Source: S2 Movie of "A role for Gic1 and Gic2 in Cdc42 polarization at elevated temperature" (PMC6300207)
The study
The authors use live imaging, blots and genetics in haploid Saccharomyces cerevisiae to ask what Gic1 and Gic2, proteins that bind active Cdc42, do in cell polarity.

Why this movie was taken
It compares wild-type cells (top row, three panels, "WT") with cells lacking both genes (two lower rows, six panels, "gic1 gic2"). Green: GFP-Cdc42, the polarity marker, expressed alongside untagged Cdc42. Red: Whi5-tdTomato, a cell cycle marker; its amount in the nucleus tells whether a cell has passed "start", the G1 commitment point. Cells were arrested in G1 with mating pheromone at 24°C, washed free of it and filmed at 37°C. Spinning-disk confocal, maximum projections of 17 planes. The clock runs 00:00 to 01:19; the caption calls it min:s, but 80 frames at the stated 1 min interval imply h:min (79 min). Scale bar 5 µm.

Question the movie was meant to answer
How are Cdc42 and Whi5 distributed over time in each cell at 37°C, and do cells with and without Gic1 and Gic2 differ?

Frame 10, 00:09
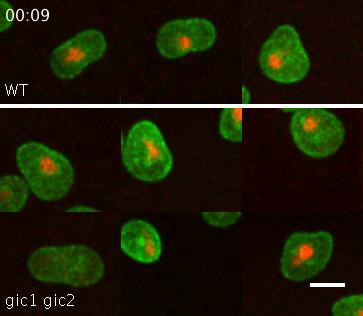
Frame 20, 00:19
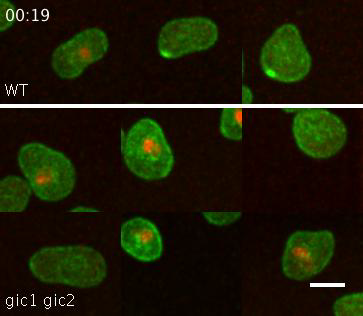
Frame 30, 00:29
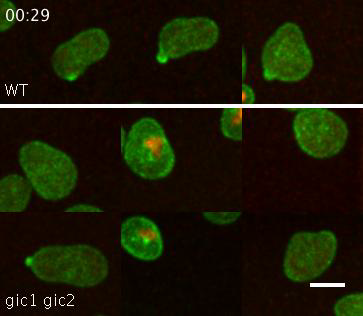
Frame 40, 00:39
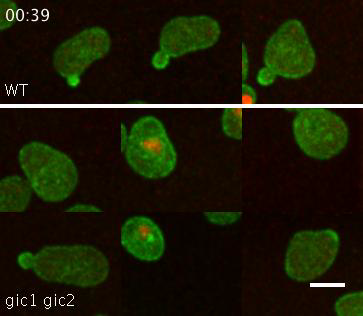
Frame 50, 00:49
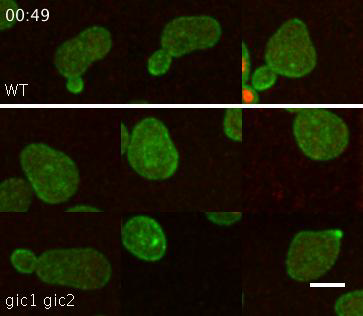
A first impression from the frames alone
Mutant polarization looks all-or-none: it succeeds about 13 to 19 minutes after start or does not happen in the movie. The three mutants that form a lasting Cdc42 focus do so about 13 minutes (elongated), 16 minutes (small) and 17 to 19 minutes (angular) after Whi5 leaves. The other three are still uncapped after about 32, 53 and 63 minutes. A simple slowing of a random clustering step would give widely spread lags, with some late successes. Similar lags plus outright failures could instead mean a limited period of competence after start, perhaps closed by later CDK states, or two classes of cell. Six selected cells cannot separate these options, so this is a hypothesis.

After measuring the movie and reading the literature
Yeast lacking Gic proteins polarize soon or rarely
Of 100 yeast cells lacking two helper proteins, about 23 gathered the polarity protein Cdc42 at one spot within 20 minutes of committing to divide and only about 3 more did so later, a plateau that the source paper plots but does not explain.

What is missing comes first. No experiment here or in the paper tests why some cells fail: no cell property was linked to success and no later cell cycle state was altered. The six movie cells alone cannot separate a slow random process from two outcomes. And one of the six contradicts a strict all-or-none reading.

Cdc42 must gather at one cortical spot before a yeast cell can bud. In S2, using the paper's definition of start (50% Whi5 exit), 3 of 6 gic1 gic2 mutants form a strong focus after about 15-16, 19-21 and 19-20 minutes, against about 1-5 minutes in 3 of 3 wild-type cells (by eye). Two mutants show none for 57 and 67 minutes. The sixth grows a broad, weak crescent at a corner about 19 minutes after start, then loses it without budding. In the Bem1 movie 3 of 6 mutants polarize, earlier, at about 9-13 minutes by eye; 3 of 3 suppressed cells polarize.

The paper had already plotted nearly the population check that the reader asked for, out to 30 minutes. In Fig 2B, read by eye, 23 of 100 Cdc42 mutants polarize by 20 minutes and 1 more by 30, where about 14 were expected at the earlier rate. For Bem1 it is 25 of 66, then 3 more against about 13 expected. The cut at 20 minutes was chosen after seeing the curve, so the p values (8e-5 and 0.004) are optimistic. Models with a non-responding fraction fit better, clearly for Cdc42 and modestly for Bem1. Fig 2C implies 2 of 26 and 1 of 29 polarizers after 30 minutes, so the plateau has exceptions.

The plateau is seen; its cause is inferred. A fixed class of incapable cells and a window that closes give the same lag curve. I lean to cell differences around a threshold because 202 of 340 mutants also fail in pheromone with Whi5 still nuclear (Fig 1D), before any late cell cycle state; but mating polarity is a different input, and green brightness in the six cells did not track success. A copy-number threshold is proposed for bem1 deletion, and temporary windows for polarity correction in other mutants.

The nearest known paper is the source itself. It reports the delay, failures and heterogeneity and plots the plateau, but does not discuss it. I opened Figs 1, 2 and 5, not Figs 3 and 4, which show blots and genetics; the raw-data table was not supplied. What is left is a modest, untested question of mechanism.

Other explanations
1) Competence window closed by later CDK states (about 20%). Not tested. For: the rate falls after 20 min; 3 of 3 strong caps in S2 are timed from start (clock 20, 38, 62 min; lags 15-21 min). Against: 202 of 340 fail in pheromone arrest before any late CDK state, although that is a different input; 2 of 26 Cdc42 and 1 of 29 Bem1 polarizers came after 30 min (from the 30 min values in Fig 2C), so no absolute close. Lags alone cannot separate a window from a fixed class. 2) Single constant-rate step, with or without delay (<5%): disfavoured by the fall in rate and the fits in a check, not by the six cells. 3) Suppressor cells in the culture are the successes (<5%): suppressed cells polarize at near wild-type times (Fig 5B) while successes are delayed. 4) Adaptation to 37C (<5%): caps follow start, not the clock, n=3. 5) Selection and scoring as the main cause (about 15-20%): the movie shows 3 of 6 successes versus 24 of 100 by 30 min; clusters were scored by eye, so weak late crescents could be scored either way; follow-up after 30 min is unknown and unequal.

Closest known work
Nearest: PMC6300207 (the source, opened): same cells, same delay and failures, and the same plateau plotted; what is left is only the reading of the plateau as a fall in rate. PMC10579396 (passages opened): copy-number variation around a GAP/Cdc42 threshold explains why about 1 in 100,000 bem1 deletion cells polarize; same logic, different gene, far rarer success. PMC13434654 (passages opened): bem1-lip cdc24-lip cells show delayed or absent polarity with a temporary window for correction; differs in mutants and in repeated attempts. PMC7328677 (review, passages opened): Gic1/Gic2 act beside Rsr1 in pre-start polarization, citing Kang et al. 2018, which my search did not find and I did not read. PMC5536948 (abstract only): start switches the mode of Cdc42 activation.

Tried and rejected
First automated pass let text, scale bar or neighbours into the WT3 and angular-mutant masks and a neighbour/edge signal into the small cell; replaced by watershed cells and sector traces plus inspection by eye. WT3 and angular red traces after about 30-48 min stay contaminated and were not used. My threshold pass on S1 was too noisy to time each cell, so S1 lags are by eye. Model test on six cells: uninformative. Median green at frame 1 did not separate strong successes (64, 125, 75) from the others (82, 123, 94), though display scaling per panel is unknown.

